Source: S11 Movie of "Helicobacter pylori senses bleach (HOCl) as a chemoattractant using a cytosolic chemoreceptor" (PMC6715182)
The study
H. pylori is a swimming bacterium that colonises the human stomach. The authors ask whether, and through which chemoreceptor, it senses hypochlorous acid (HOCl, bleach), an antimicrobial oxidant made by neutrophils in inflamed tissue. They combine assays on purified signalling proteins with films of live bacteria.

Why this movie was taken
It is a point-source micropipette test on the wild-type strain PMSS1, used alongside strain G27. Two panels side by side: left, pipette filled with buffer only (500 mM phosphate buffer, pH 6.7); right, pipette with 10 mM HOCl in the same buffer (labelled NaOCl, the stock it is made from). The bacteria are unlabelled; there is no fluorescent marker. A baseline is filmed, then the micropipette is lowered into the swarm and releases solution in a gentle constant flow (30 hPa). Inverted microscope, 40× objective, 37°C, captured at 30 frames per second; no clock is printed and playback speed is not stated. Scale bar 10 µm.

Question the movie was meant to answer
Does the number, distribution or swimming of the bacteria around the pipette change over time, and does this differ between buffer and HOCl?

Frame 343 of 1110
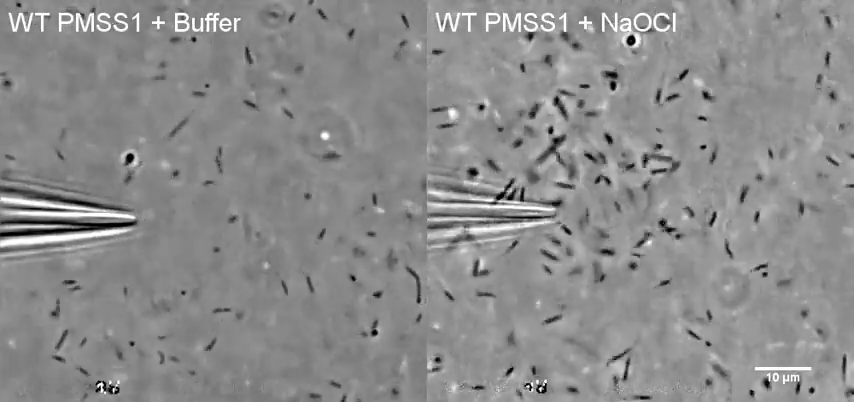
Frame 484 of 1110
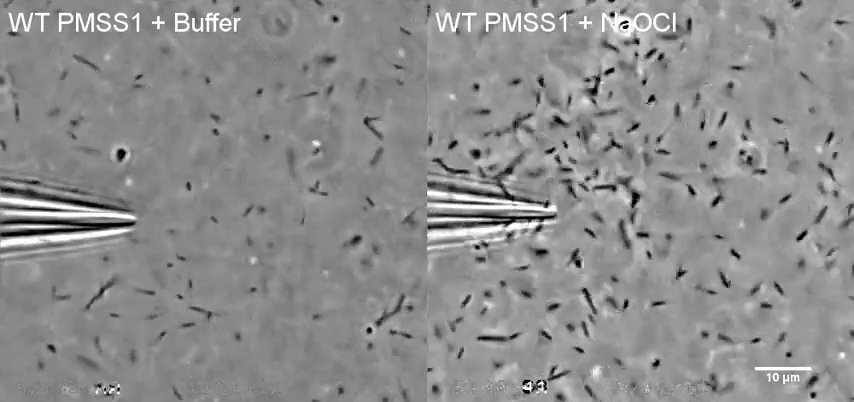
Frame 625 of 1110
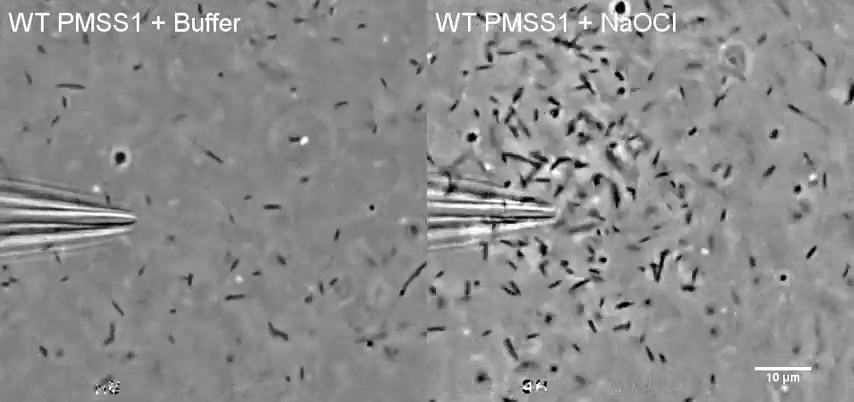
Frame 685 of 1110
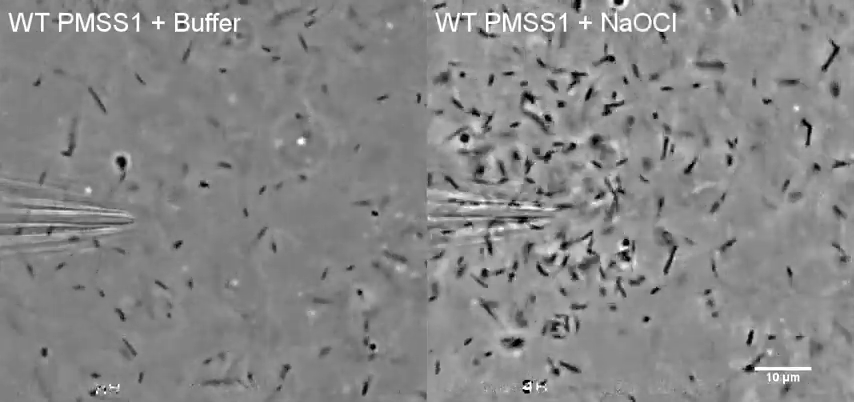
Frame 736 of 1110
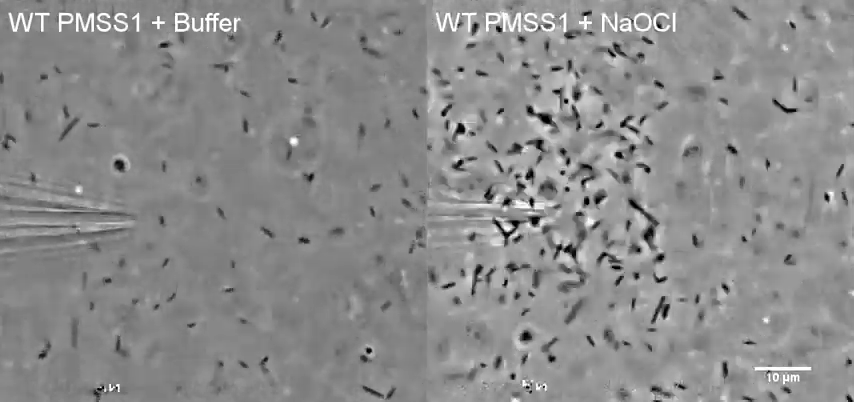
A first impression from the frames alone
H. pylori gathers at a bleach source within seconds and stays while still swimming. Seen: sharp cells within 20 µm ahead of the HOCl tip rise from about 12 (201-209) to 23 (299-343) and 32-34 at the end, while buffer stays at about 6-10. Rods around the HOCl tip rearrange about as fast as at baseline, and passive bodies are not drawn in. Known: HOCl is an antimicrobial oxidant, so escape or paralysis would be the naive expectation. Inference: the redistribution looks like positive chemotaxis, probably through fewer reversals up-gradient. The film cannot show which receptor acts, or whether HOCl itself or a reaction product is sensed.

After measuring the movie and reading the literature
Stomach bacteria gather at a bleach source
In one film, swimming stomach bacteria (H. pylori) pile up around a pipette leaking bleach within about six seconds and keep swimming there, while they do not gather at plain buffer; this is the main result the source paper already reports and plots.

What is untested comes first: no movie has a quenched-HOCl or pH-matched pipette, so the film cannot say which chemical is sensed, and my tests of how the cells steer were weak.

H. pylori lives in inflamed stomach tissue, where neutrophils make hypochlorous acid. The first reader saw bacteria gather at a bleach pipette and stay while swimming. The pixels agree. Within 20 µm ahead of the HOCl tip the count goes from 12 before the pipette, and 9 just after insertion, to 20 and then 24; at the buffer tip it goes from 12 to 7-10. HOCl is above buffer in 141 of 141 late sampled frames at two thresholds and 138 of 141 at the third, against about half before. The rise is clear by 4-7 s after insertion. Inner density levels off at about 40 cells per 1000 µm2 while the cloud widens to 40 µm. Cells near the tip swim at 11-14 µm/s and 3-5% are slow. Neither of two passive bodies is drawn in.

It repeats in G27 (S10) and again in PMSS1 (S12), where the local excess goes when the pipette is withdrawn. It is absent in the cheA and tlpD movies and ambiguous in tlpABC. Against: the G27 buffer field also gains some cells close to the tip; the tlpD field is sparse; and contrast changes at insertion make absolute counts unsafe, so the buffer decline should not be read as escape.

The best explanation is positive chemotaxis. The reader's mechanism, fewer reversals up-gradient, is not shown here. Inward movers turn less than outward movers, but this was so before treatment too. Net inward motion is positive early, yet arbitrary centres do as well in 3 of 15 and 1 of 15 cases. Turns near the source rise late. The evidence for fewer reversals is the paper's, in uniform HOCl.

In the same assay H. pylori gathers at phosphate of pH 7.1 and needs TlpD to gather at higher pH, so loss in tlpD does not separate HOCl from a pH rise; the authors report that pH was checked and that HOCl acts on purified TlpD complex. A 2026 preprint on Salmonella proposes zinc depletion as the signal for related receptors.

The observation is the source paper's title result, plotted for this strain in Fig 6A-B, with replicates and urea, cheA, tlpD and removal tests in S8-S10 Figs. It is true and already reported.

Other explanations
1. Trapping or paralysis: slow tracks 3-5% at the HOCl tip, and cheA cells do not gather. About 4%.
2. Flow or passive drift: 0 of 2 passive bodies drawn in, buffer pipette in S11 does not gather. For: G27 buffer rises a little near the tip. About 3%.
3. Focus or display scaling: contrast and detected cells fall in both S11 panels when the pipette enters, and the tlpD buffer count moves from 27 to 66 on background texture, so absolute counts across the insertion are unsafe. It does not give a local excess that grows after insertion and vanishes on removal. About 3% as whole cause; likely part of the buffer fall.
4. Raised pH: in the same assay H. pylori gathers at phosphate of pH 7.1 through TlpD, so the tlpD result does not exclude it. Against: the authors measured pH so that it did not shift, and HOCl acts on purified TlpD complex. About 7%.
5. A product or consequence such as chloramines or zinc depletion: untested here; compatible with chemotaxis. About 15%.

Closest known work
PMC6715182 (opened; source): same result, same film, plotted; nothing of substance is left as new.
PMC5245789 (opened): same pipette assay; attraction to urea and, TlpD-dependent, to raised pH; no HOCl.
PMC13370339 (opened in part; 2026 preprint): Salmonella attracted to 0.01-1 mM HOCl sources, first repelled at 10-100 mM, through McpA and its zinc cysteine; calls it unknown whether the H. pylori behaviour is artefact or species-specific, and proposes zinc depletion. Other species and mechanism.
PMC12871147 (opened in part): TlpD structure; cites the source for HOCl sensing.
PMC8262984 (abstract only): HOCl sensing by E. coli DgcZ.
PMC5913845 (tried, not available).
What is left: only a radial detail (inner density levels off while the cloud widens), from one field.

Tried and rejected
Fewer reversals up-gradient: right sign, but also present before treatment and sensitive to density. Net inward velocity: not specific to the tip against placebo centres; I drop the claim made in my first version. First S12 count (whole field, fixed threshold) showed no fall after removal and the whole-field count even rises late with contrast; local contrast normalisation shows the local excess disappearing, not a fall in total number. First passive-body tracker jumped to swimmers. tlpD buffer count rejected as background texture.

